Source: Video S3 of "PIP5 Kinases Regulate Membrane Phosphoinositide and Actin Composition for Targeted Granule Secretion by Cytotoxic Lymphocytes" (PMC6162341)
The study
The authors film mouse OT-I cytotoxic T lymphocytes (CTLs) meeting peptide-pulsed EL4 target cells, and ask how membrane lipids, lipid kinases and actin behave at the contact (the immunological synapse).

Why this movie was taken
To follow the three PIP5 kinase isoforms, enzymes that make PI(4,5)P2, in live CTLs. Green: tagged PIP5Kβ (part A), PIP5Kα (B) or PIP5Kγ (C). Red: Lifeact, reporting F-actin. Blue: target cells (farnesyl-TagBFP2, a membrane marker). For PIP5Kγ the tag is mCherry and Lifeact is EGFP, so display colours are swapped. Panels, left to right: merge, green, red. Spinning-disc microscopy; stacks of 12-18 planes, 0.8 µm apart, nominally every 12 s. Scale bar 3 µm. Clock printed as min:s (first frame 0:00.000, last 11:06.031). The file probably joins the three parts, so cell, zoom and clock may change partway; the order A, B, C is assumed, not labelled.

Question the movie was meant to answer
Where in the CTL are each PIP5 kinase and F-actin, and does either distribution change during contact with a target, and when?

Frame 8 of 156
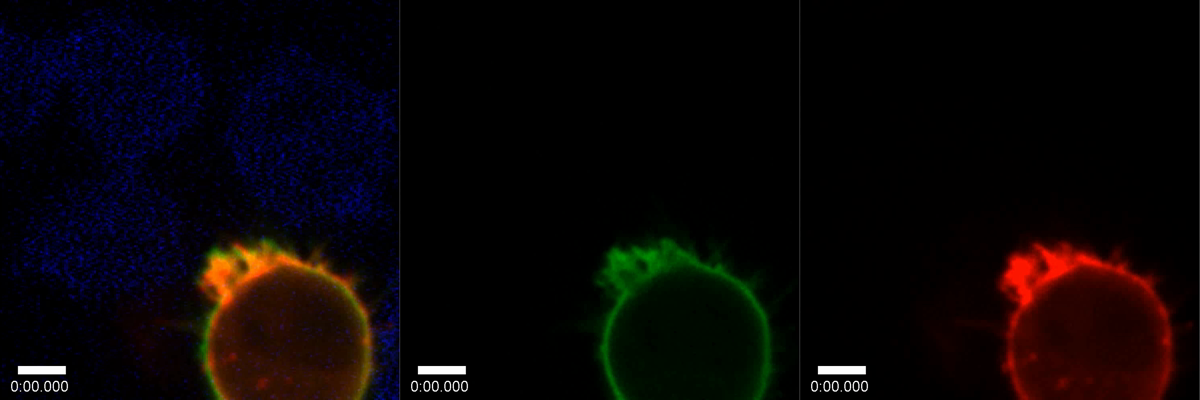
A cytotoxic T lymphocyte kills by recognising peptide-MHC on a target and building a synapse, then secreting perforin and granzymes through a small patch of it. PIP5 kinases phosphorylate PI4P to make PI(4,5)P2, a lipid that recruits and activates actin regulators and is also the substrate of PLCγ, which TCR signalling switches on. In other work on CTL synapses, F-actin thins at the centre of the contact within about a minute, together with PI(4,5)P2 and well before granules arrive at about six minutes (PMC4448150). The experiment asks whether the kinases leave too, and when relative to actin.

At this clock zero the CTL appears to be searching, with no synapse yet. Its body is round, and a dark gap separates most of it from the faint EL4 cells, with no flattened interface. It is already polarised, though: F-actin is concentrated in ruffles and finger-like protrusions on the side facing the targets, the leftmost of which lies close to one of them. The kinase, named as PIP5Kβ on the opening card, lines the whole visible plasma membrane and the ruffles, with little in the interior, so the enzyme sits where its product is needed. Kinase signal slightly beyond actin at some ruffle edges probably reflects a small offset between channel exposures, since the smooth body shows it too.

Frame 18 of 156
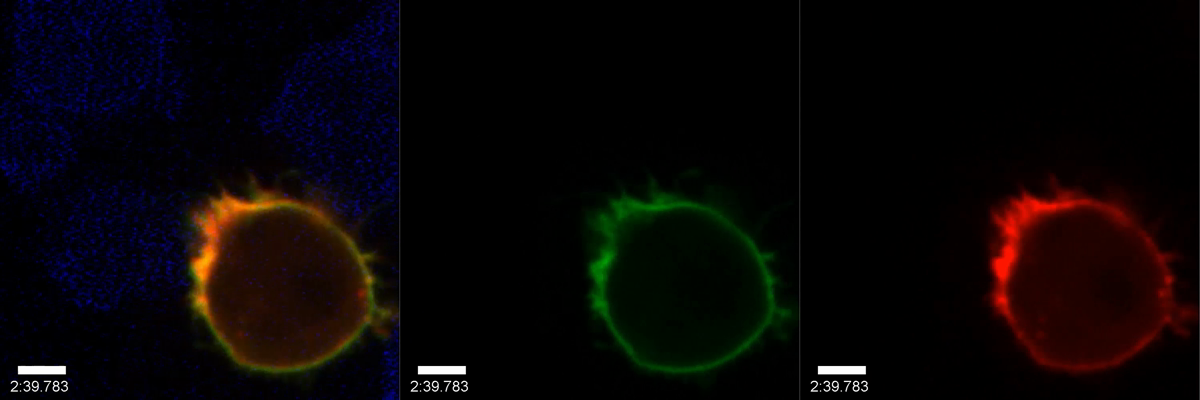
The CTL seems to be turning exploratory ruffling into a first contact with the neighbouring target on its left. During the first minute its ruffles fold and extend toward that cell. By about 1:20 to 1:46 they have compacted into a dense F-actin band along the flank facing it, and that flank flattens. Early TCR and integrin signalling through Rac and Arp2/3 would produce such a band, though ruffles simply collapsing against the target could look similar.

By 2:39 the band is thinner and patchier, with spiky protrusions again, so actin is being remodelled. It has not cleared from a defined centre, and the contact could still be tentative.

PIP5Kβ remains around the whole membrane, including this flank. Its modest brightening there is probably folded membrane rather than recruitment, since actin is far more concentrated. Kinase loss has therefore not begun. Actin- and kinase-bearing protrusions on the opposite side suggest the cell has not committed to a single contact.

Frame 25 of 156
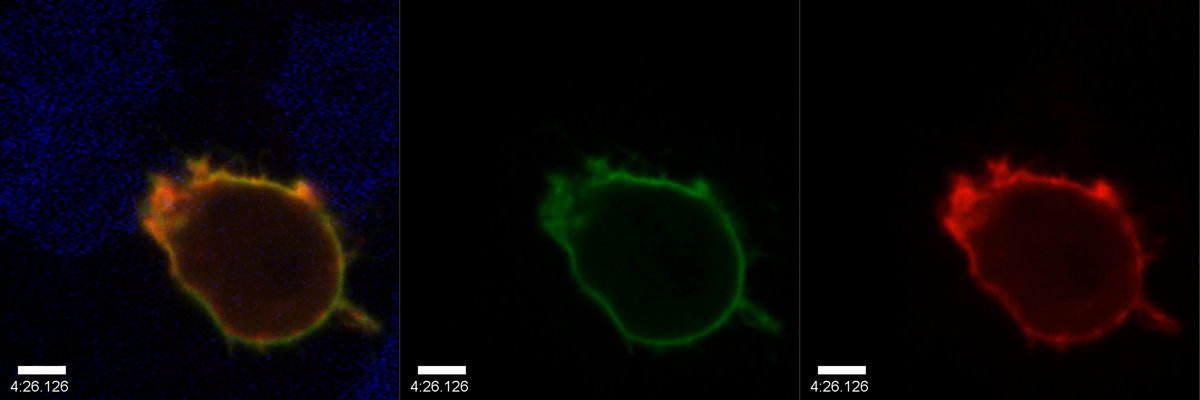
The CTL is now crawling toward the targets with a polarised, migratory shape, rather than settling into a synapse. F-actin drains from the lower part of the target-facing flank, which becomes smooth and later slightly indented, and concentrates in a ruffled front that advances about 3 µm in under two minutes. Behind it the body elongates, and a thin process trails from the opposite side, probably a uropod or a membrane tether still stuck down. Arp2/3-driven growth at the front with myosin-driven contraction behind would produce this. My earlier reading of the flank as a first contact now looks premature.

By 3:59 the front has a bright actin rim around a dimmer interior, and by 4:26 it has broken into clumps touching the target's edge. This is probably folding lamella, not synaptic clearance, because no broad, flat interface exists.

PIP5Kβ still lines the body, front and tail. Its diffuse signal at the front probably comes from obliquely sectioned folds, and no local loss is evident.

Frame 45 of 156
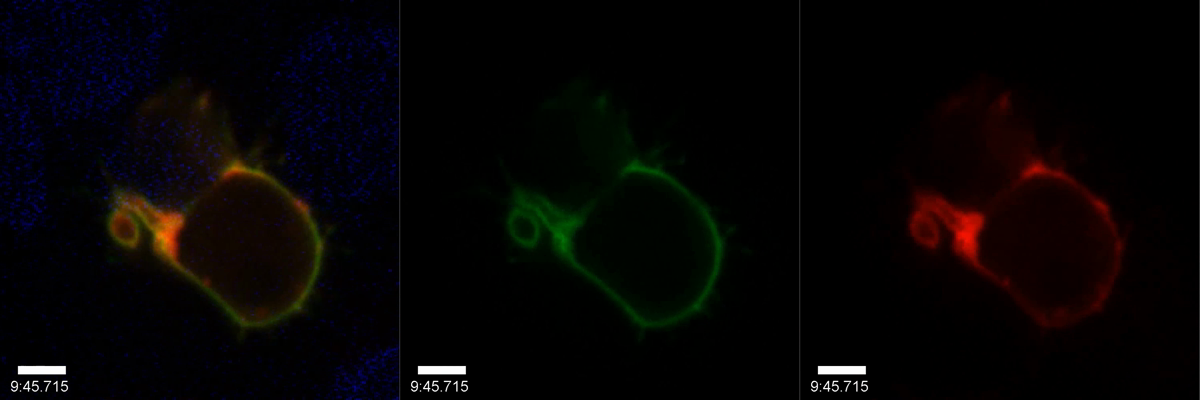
The CTL has now committed to a target, and both PIP5Kβ and F-actin are lost from the contact. By about 6:39 target membrane nests between two actin-rich prongs, so the contact is probably already forming while the front still ruffles, and the trailing process has largely retracted by 7:05. From 8:52 to 9:45 the CTL body has a broad, smooth interface flanked by two shoulders.

From 6:39 to 7:59 F-actin along the edge between the prongs is still two to three times as strong as at the CTL's rear, whereas PIP5Kβ there is only about half its rear level. By 8:25 the actin strand has gone too, and both stay faint to 9:45. The kinase may therefore fall about a minute before actin, but folding and oblique sectioning leave the order uncertain. PIP5Kβ persists around the rest of the membrane, arguing against bleaching.

Less local PI(4,5)P2 synthesis, together with PLCγ hydrolysis, would probably release actin regulators and open the cortex for granules, which are unlabelled here. The faint haze around the target is probably thin CTL lamella wrapping it. The ring beside the lower shoulder, carrying kinase and actin, is probably a folded protrusion.

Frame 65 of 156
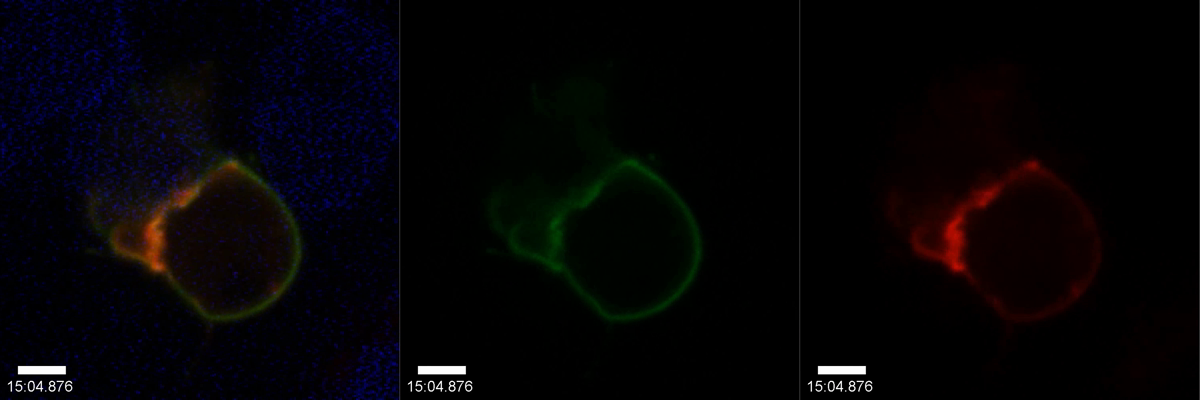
The CTL keeps hold of its target for five more minutes while the cleared synapse refills from its edges. From about 10:12 F-actin in the lower shoulder extends along the interface as a tapering tongue, narrowing the gap to the upper shoulder. A dip in actin ahead of the tongue persists to about 13:18, then fills by 14:11 to 14:38, and by 15:04 a folded F-actin band spans most of the contact. PIP5Kβ fills in over the same minutes: at the narrowest point it rises from about a quarter of its rear level at 10:38 to about half by 11:58, and from 13:18 a thin, continuous line at about 70% spans the contact. The two return together at this sampling, so I cannot say which leads.

Renewed PI(4,5)P2 synthesis would probably help rebuild this cortex. In other work on CTL synapses, actin recovery closes the secretory window (PMC7890359); here secretion is unlabelled, and a focal shift toward the actin-rich synapse edge could mimic refilling.

The CTL's thin lamella reaches the target's far side by 11:05, supporting the wrapping interpretation, then draws back or leaves the plane after 13:18. F-actin around the CTL's rear dims by about 40%, but PIP5Kβ there dims by about 30% and the interior haze of Lifeact falls as well, so much of this is probably bleaching. Actin still stays strongest at the contact, so the cell remains polarised.

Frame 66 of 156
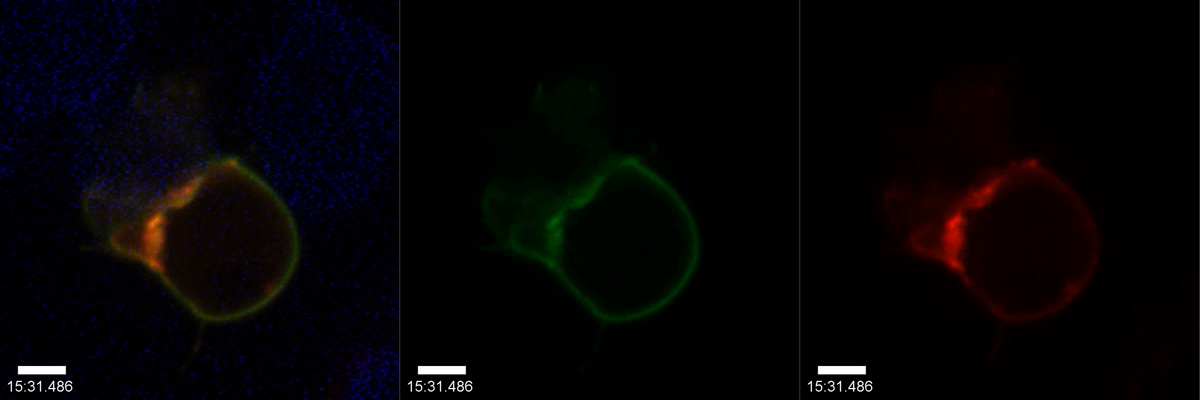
The synapse stays closed and the CTL keeps consolidating its rebuilt cortex. Over these 27 s the creased F-actin band smooths into two thicker pads, one at the lower shoulder and one further up the interface, joined by a narrow, dimmer bridge. PIP5Kβ follows both pads and looks slightly stronger there than at 15:04. This modestly supports the enzyme returning along with actin, although stacked or tilted membrane would brighten both markers too. The bridge is probably just a thin part of the band, as nothing like the earlier broad cleared zone has reopened.

The rest of the CTL holds its shape, with PIP5Kβ still continuous around the rear and the faint lamella still over the target. A thin process on its underside, already faintly traceable over part of its length, becomes distinct over about 3 µm and carries faint actin and kinase. It is probably a filopodium or retraction fibre that swung into the plane rather than grew.

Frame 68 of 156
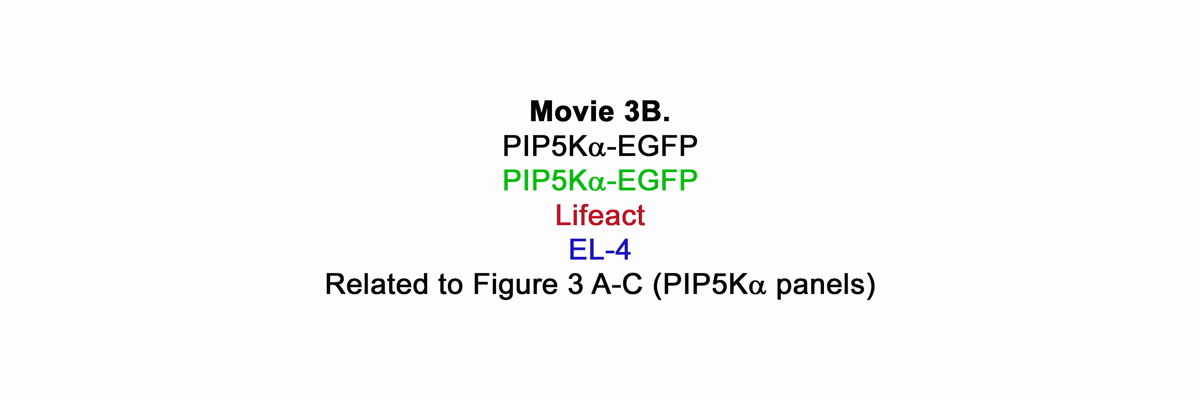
No cell is visible in this frame. It is the title card for part B, so the first CTL's record ends here, last seen at 15:31 with its synapse closed and PIP5Kβ and F-actin back across the contact. Together with the opening card, which names PIP5Kβ, it confirms the A-then-B order. That part showed loss and return of both markers, but not their exact order or whether granules were secreted.

The next CTL carries PIP5Kα-EGFP with Lifeact. The isoforms share a catalytic core that makes PI(4,5)P2, and in other work they bind membranes partly through positively charged surfaces attracted to anionic lipids (PMC6470250). If PIP5Kα also leaves the synapse, a shared cause such as falling inner-leaflet charge becomes more plausible, though the movie cannot prove it. Different cells and expression levels mean only distribution and timing, not brightness, can be compared.

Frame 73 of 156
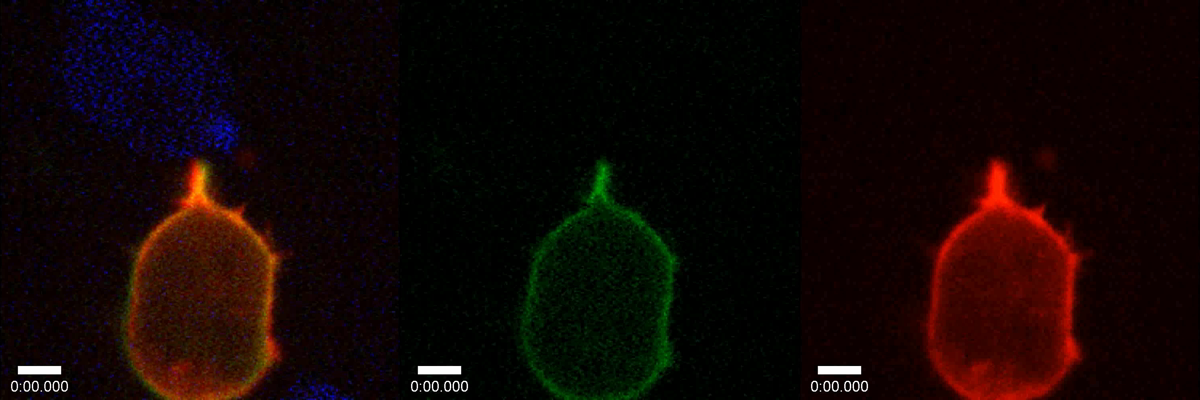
This second CTL, now carrying PIP5Kα, appears to be at or just before first touch. A single stout protrusion about 3 µm long reaches toward the nearest EL4 cell, its tip ending close to a small bright knob of target membrane. The rest of the CTL front is still rounded and separated from the target, so no synapse has formed. The protrusion is the most F-actin-rich part of the cell, probably a bundle or folded ruffle driven by Arp2/3 or formins, which would let T cell receptors sample the target before the body commits.

PIP5Kα lines the whole visible membrane and the protrusion, with only a weak interior haze, much as PIP5Kβ did before contact. Its brightening in the protrusion probably reflects closely apposed membranes rather than recruitment. F-actin forms a continuous cortex with small spikes along one flank. This is the pre-contact baseline: neither marker has cleared anywhere, so any later loss at the target-facing side can be judged against it.

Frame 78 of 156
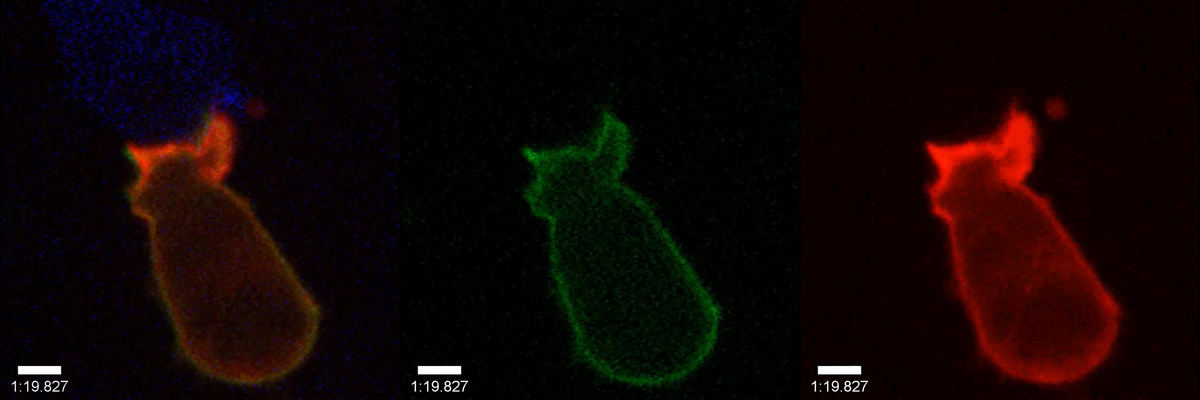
The CTL has turned its single probe into a broad leading edge that now cups the target's near side, probably making first contact. By 0:27 the front tapers toward the target and the protrusion has given way to small folds. By 0:53 a dense F-actin ruffle has grown on one side of the front, and by 1:20 the front is concave, with an actin-rich horn at each end. One horn reaches the target's membrane knob. The body narrows and elongates behind it, as expected if Arp2/3-driven growth at the front is coupled to myosin contraction. TCR or integrin signalling may now be reinforcing this, but migratory ruffling alone could produce the same shape.

PIP5Kα still lines the entire outline, including the concave edge and both horns, but is much less enriched there than F-actin. Actin growth therefore needs no comparable kinase accumulation, and the synaptic loss seen with PIP5Kβ has not begun. The actin-poor hollow between the horns lies inside the cell, behind an intact actin edge, so it is not synaptic clearance.

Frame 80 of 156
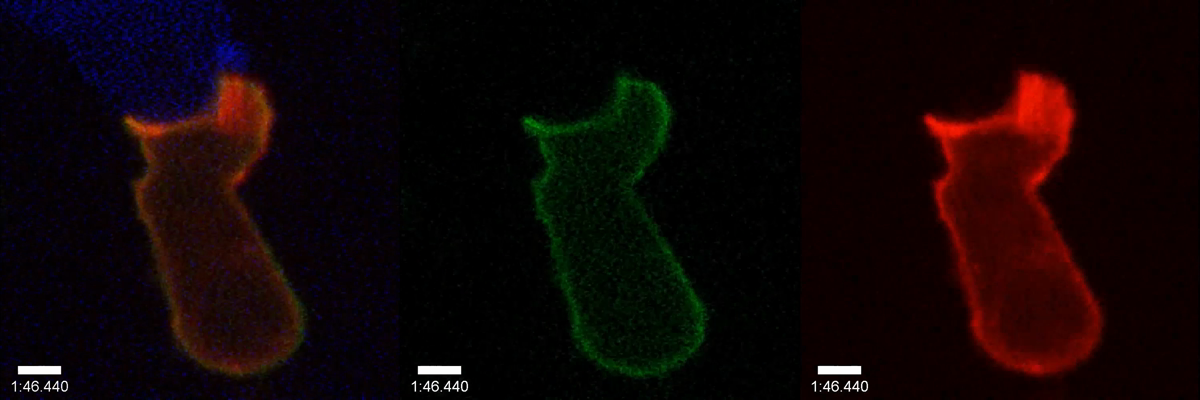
The CTL is now spreading onto its target, and the contact looks like an early synapse. In about 27 s the larger horn advances nearly 3 µm beside the target while the rear moves less than 1 µm, and a waist appears behind the widened front. Arp2/3-driven growth at the front, with the body lagging, would explain this. The edge between the horns is now smooth and fits the target's curve, which supports the earlier reading of first contact.

F-actin along that edge thins from a thick band to a narrow rim, while staying dense in both horns. This could be the start of outward actin clearance, but stretching of the front or a changed section through it would look similar. The broad actin block in the larger horn is probably a folded or tilted lamella.

PIP5Kα still lines the whole edge, including the thinned stretch, so kinase loss has not clearly begun. Actin thinning may precede it here, though the rim is not yet cleared of either marker.

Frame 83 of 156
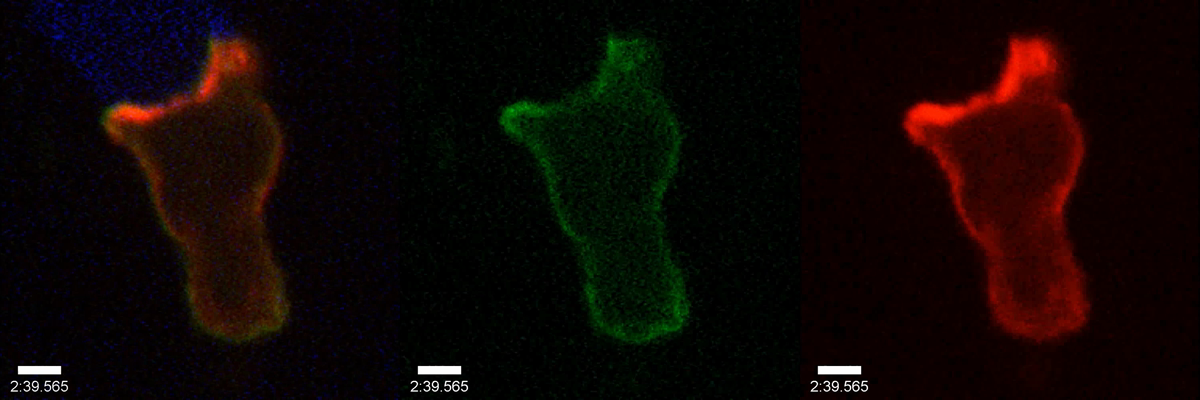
The CTL is committing its body to the target, and the synapse is spreading. The upper horn climbs about 2.5 µm further along the target, the rear follows by roughly 2 µm, and the waist now sits further back on the cell as the front swells and the rear narrows. Myosin contraction at the rear, pushing cytoplasm through the waist, would probably explain this.

F-actin along the contact first thickens into a continuous band by 2:13. My suggestion that its thinning at 1:46 began clearance was therefore premature. By 2:39 the band has split into two dense pads at the horns, joined by a thinner bridge, as expected if actin is starting to move outward, though an uneven ruffle could look similar.

PIP5Kα looks weak beside this dense actin, but along the contact it is still close to its level on the flanks at both 2:13 and 2:39, while F-actin is enriched two- to threefold there. Early actin accumulation therefore needs no matching kinase accumulation, and kinase loss has not clearly begun.

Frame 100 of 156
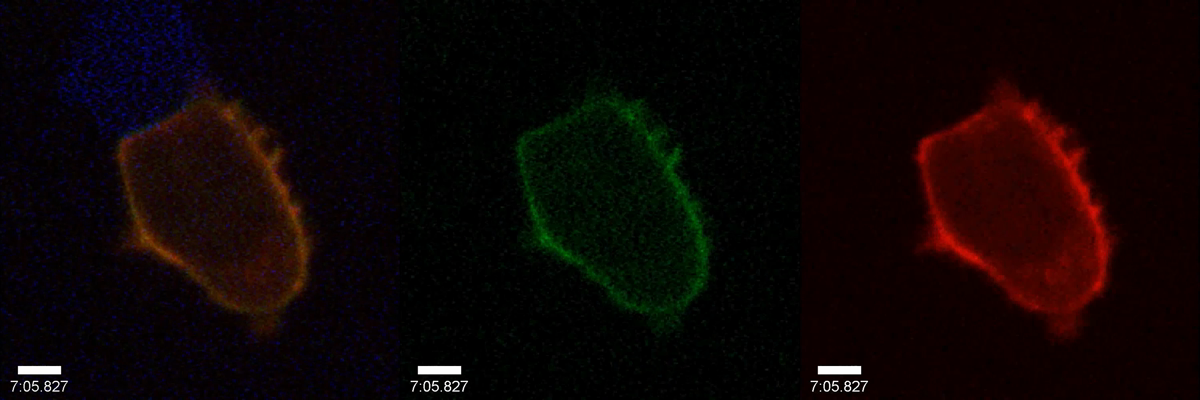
The synapse clears and then rebuilds its cortex. By 3:06 F-actin along the contact has lost about half of its enrichment while PIP5Kα is still close to flank level. By 3:32 both have left the middle, where the kinase is about half its flank level, and actin stays dense only in the two shoulders, as expected for outward clearance. This doesn't support kinase loss coming first; at 27 s spacing the two probably leave together.

Both are still sparse at 3:59, but from 4:26 to 4:52 a thin, continuous rim of each spans the contact again, so the strongly cleared phase lasts about a minute. PIP5Kα returns with actin, to 85-100% of its flank level, as expected if renewed PI(4,5)P2 synthesis supports the new cortex. From about 6:12 it slips below flank level again, to roughly 60-70% at 7:05, while the actin rim persists. That could be a shallow second loss or a changed section.

The shoulders then shrink, the rear shortens and the waist disappears, leaving a rounder CTL with a flatter, shorter contact and new spikes on its far flank. Spreading has probably given way to relaxation or early disengagement, although the target remains attached. Granule release is unlabelled.

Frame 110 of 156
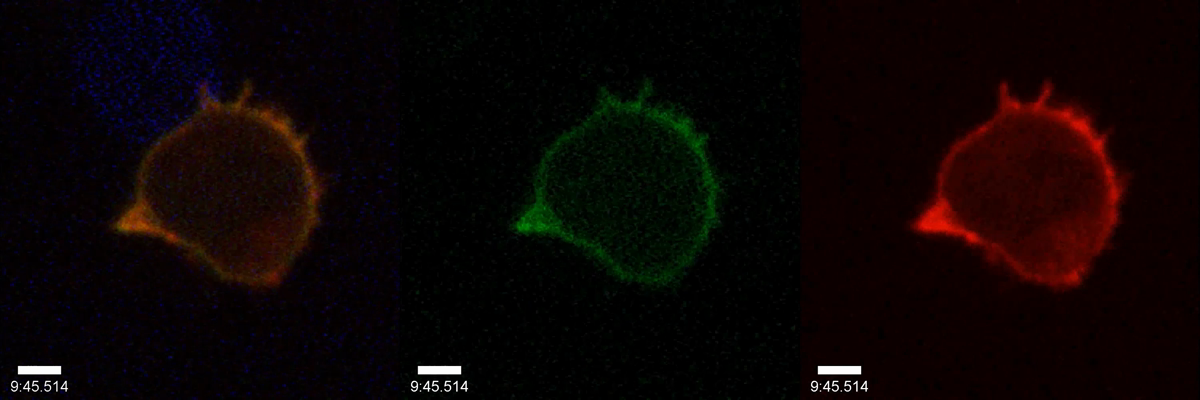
The CTL is relaxing from its synapse-shaped form towards a round, exploratory one, probably loosening its grip on the target. Its flat contact edge bows outward over about two minutes, its long axis shortens from about 17 to 14 µm, and the small tuft at its rear is absorbed. Falling adhesion and cortical tension would produce this, although target membrane still lies against the CTL, so separation has not occurred.

PIP5Kα along the contact dims further, to about half its flank level at 7:59 to 8:25, then partly recovers by 9:45. F-actin dips at 7:59 too, but is back as a beaded rim near flank level at 8:25 before settling thinner than on the far flank. A thin cortex can therefore stand where little kinase is seen. This may be a second, shallow kinase loss, though the bowing edge could also be tilting out of the plane.

New actin growth occurs away from the synapse centre: a stub on the flank beside the contact thickens into a wedge about 2 µm long, and two filopodia appear near the target's other edge by 9:18 to 9:45. PIP5Kα is bright in the wedge, probably because folded membranes overlap there, though local recruitment remains possible.

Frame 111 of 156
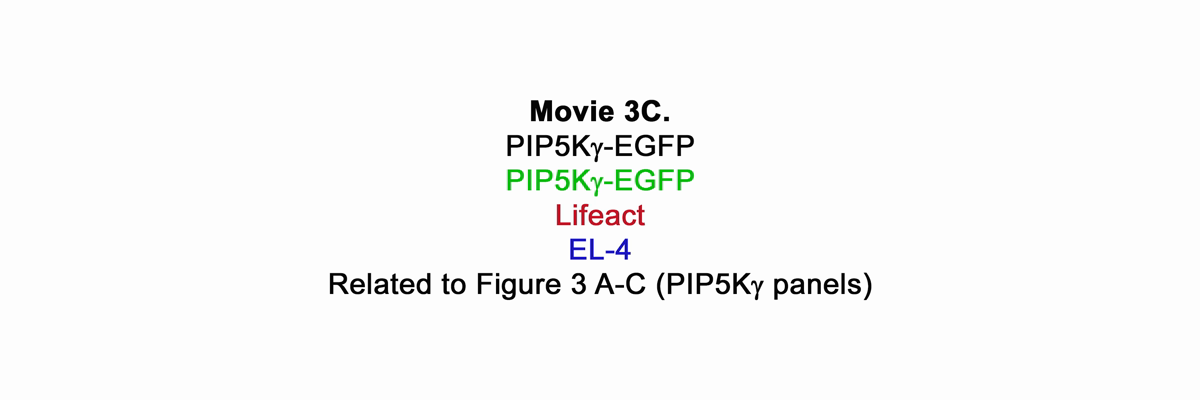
No cell is visible: this title card for part C ends the PIP5Kα record and confirms the A-B-C order. The second CTL was last seen at 9:45 against its target, with PIP5Kα and F-actin again lining the contact. Two isoforms in two cells therefore showed transient synaptic loss and return. PIP5Kβ seemed to fall before actin cleared, whereas PIP5Kα left with it or later, so no common order emerges. Loss of both isoforms makes a shared cause, such as falling inner-leaflet charge, more plausible, but does not prove it.

The next CTL carries PIP5Kγ, a useful contrast. In other work, PIP5Kγ can bind talin, linking PI(4,5)P2 synthesis to integrin adhesion; in T cells one splice form sits in the uropod while another is transiently recruited to the contact (PMC4865508). Talin binding could keep PIP5Kγ in the adhesive synapse edge or rear, whereas lipid charge alone predicts depletion like the others. The variant is unstated. The card calls the tag EGFP whereas the background says mCherry, but both assign the same displayed signal to the kinase, so the comparison stands.

